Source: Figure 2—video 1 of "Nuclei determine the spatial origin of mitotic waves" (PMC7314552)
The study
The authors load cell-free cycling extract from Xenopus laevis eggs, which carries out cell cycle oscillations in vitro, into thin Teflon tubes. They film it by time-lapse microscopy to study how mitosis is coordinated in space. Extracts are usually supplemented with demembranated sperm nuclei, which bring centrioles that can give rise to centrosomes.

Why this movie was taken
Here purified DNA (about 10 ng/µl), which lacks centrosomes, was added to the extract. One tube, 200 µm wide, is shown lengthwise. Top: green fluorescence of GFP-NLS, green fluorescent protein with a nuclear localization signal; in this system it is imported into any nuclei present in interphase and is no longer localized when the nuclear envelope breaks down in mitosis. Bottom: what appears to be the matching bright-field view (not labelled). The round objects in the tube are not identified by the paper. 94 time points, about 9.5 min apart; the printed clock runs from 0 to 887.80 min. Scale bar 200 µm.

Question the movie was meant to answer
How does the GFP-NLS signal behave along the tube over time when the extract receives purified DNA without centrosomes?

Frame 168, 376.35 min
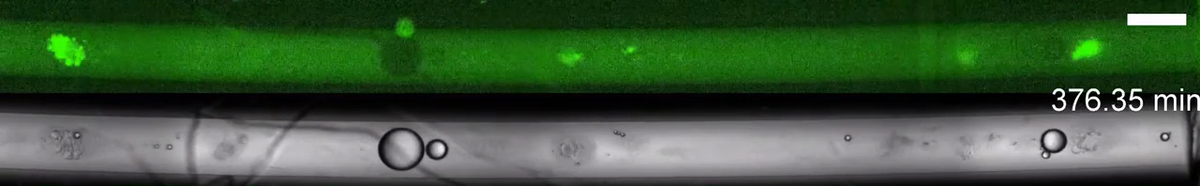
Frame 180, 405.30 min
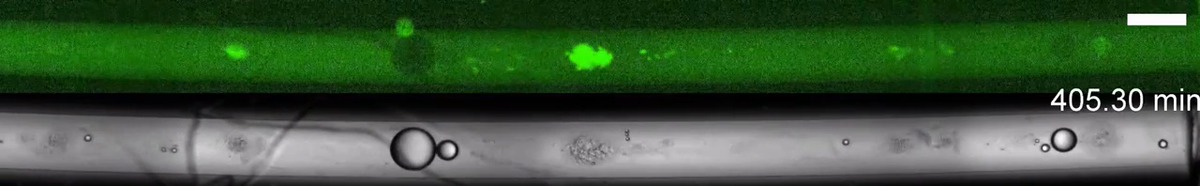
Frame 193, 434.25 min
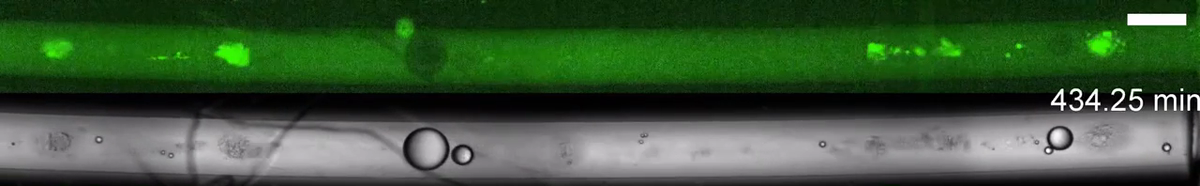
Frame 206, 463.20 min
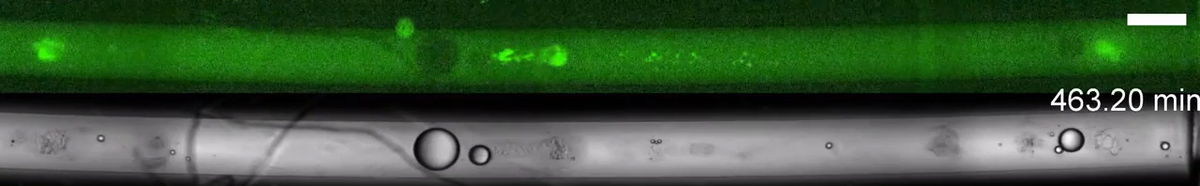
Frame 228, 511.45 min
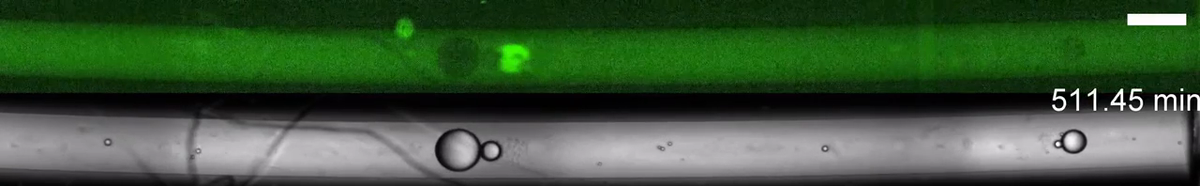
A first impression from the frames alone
The last loss of nuclei may be a tube-wide death or failure transition rather than a ninth mitosis. Seen in frames: by 472 min bright-field still shows granular patches at several nuclear sites. By 501 min these have largely vanished along the tube, leaving smooth extract. In the same interval weakly importing mid-tube nuclei empty early, outer nuclei do not refill, the order is no longer outward and droplets stop. After earlier mitoses the patches or new nuclei returned within about 20-30 min. Known from other work: caspase activation can spread through Xenopus egg extract as a trigger wave at about 30 µm/min. Inference: a second, irreversible wave or a near-simultaneous collapse may have replaced the mitotic one. GFP-NLS release alone would look like mitosis.

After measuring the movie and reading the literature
Frog extract stops for good along the tube
After many rounds of nuclei forming and dissolving, all twelve stretches of one 4 mm tube of frog egg extract went still within about 50 minutes and did not restart in the remaining six hours, but the film cannot show whether the extract died, ran out of energy or stopped during a last division.

The movie has no caspase, Cdk1 or ATP readout, so why the extract stopped cannot be tested here. What is seen is a permanent stop in one tube.

Until 482 min, bright-field shows granular patches, drifting droplets and filling nuclei. By 502 min, 5 of 5 followed patches are gone or nearly so. Motion falls in 12 of 12 stretches, starting by about 482 min and reaching a floor at 521-531, and 5 of 5 tracked objects come to rest. Tube-wall contrast and background GFP stay nearly flat, so focus and bleaching do not explain it. No nuclei re-form in about 390 min, whereas earlier cycles refilled in about 25-35 min.

Was a ninth mitosis involved? It may have been. Of 6 sites with GFP at 482 min, 4 emptied by 502. Three of those 4 did so 70-80 min after their previous mitosis, about when another was due. Only one weak nucleus emptied early, at about 40 min. Two of 6 sites, one bright and one dim, kept GFP and faded slowly over hours. The outer nuclei were due back only at about 490-500 min, so their failure to refill adds little. I favour a terminal shutdown (85%), but whether it also emptied the nuclei, or a ninth mitosis did, is about even.

Was it one caspase wave? A front at about 28 um/min would need roughly 145 min end to end, or 70 min from both ends. Patch loss took about 20 min over 3 mm, so one front is unlikely. Against that reading, outer patches went a frame before two of three mid-tube nuclei, the motion decline took about 50 min, and my arrest-time fits are noisy. Several origins, or energy loss, fit as well.

Three of 4 usable other movies also end irreversibly, but 0 of 4 show this combined near-synchronous loss. Fig1-video1 freezes with GFP still in nuclei; Fig1-video2 loses its patches in the last mitotic wave.

The paper does not discuss these endings in the passages read. Fig. 2D, which shows this tube, stops near 470 min. Fig. 1-figure supplement 3 plots unremarked terminal losses in other tubes, some sweeping against the previous wave. Apoptosis of cycling extract in tubes at about 28 um/min is published (PMC11237086), and possible apoptosis after a few cycles is mentioned in PMC7755385. The finding is real but of a known kind; only the near-synchrony, in one tube at 9.65 min sampling, is left as new.

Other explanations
1. A ninth mitosis began mid-tube and the extract then stopped: about 45%. For: 3 of 4 emptied nuclei are on time. Against: x~940 early; half of the x~510-565 cluster emptied while the other half kept GFP; motion ended outside mid-tube too. Ordinary mitosis alone, without a terminal stop: under 5%.
2. One apoptotic front at ~28 um/min, or one from each end. Predicts 36 min/mm: ~145 min end to end, ~70 min from both ends. For: 3 of 3 outer patches were gone by 492 and 2 of 3 mid-tube GFP nuclei only by 502, an inward order; the motion decline spans ~50 min. Against: x~690 emptied by 492, in the same frame as the outer sites; patch loss spans about 20 min over 3 mm; half-time fits gave 1.2 (linear) and -5 min/mm (V), step fits 1.1 (95% -12 to 15) and 1.1 (-25 to 25). These fits are noisy (sd 24 and 43 min) because droplets and departing nuclei mistime columns, so they are weak evidence. About 10%.
3. Several apoptotic origins under ~1 mm apart: not excluded, about 25%.
4. Energy depletion or decay: about 45% of the terminal case. For: periods lengthen; Fig1-video1 freezes with GFP inside nuclei. No ATP measurement.
5. Defocus, bleaching, splice: under 3%.

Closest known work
Nearest, PMC11237086 (opened in passages): cycling Xenopus extracts in thin PTFE tubes underwent apoptosis with waves at 28.1 and 27.7 um/min; induced waves 27.5 +/- 0.8. Same: cycling extract in a tube ends itself. Differs: caspase substrate and a travelling front there; no caspase readout and near-synchronous patch loss here. PMC7755385 (opened in passages): replicates "ceased cycling after a few cycles, possibly due to apoptosis", in wells, not mapped. PMC5922972 (opened in passages): energy-depletion model of lengthening cycles and eventual arrest in droplets. PMC3156807 and PMC3599861 (title and abstract only): unfertilised eggs die by apoptosis. Cheng and Ferrell 2018 not opened. Left as new: only the near-synchrony along 4 mm, in 1 tube, at 9.65 min sampling.

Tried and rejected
Splice and duplicate frames, defocus and bleaching. Arrest-time maps by half-time (444-540 min) and step fit (sd 43 min) are too noisy to serve as positive evidence of synchrony. A first count of two early-lost nuclei at x860-1000 was withdrawn: the images show one weak nucleus straddling two bins. A first statement that all motion stopped within 20 min was withdrawn: it takes about 50. Video 1's no-nuclei tube gave no arrest time because stitching and label flicker dominate. The Fig1-video2 late change is partly illumination or focus at the left.

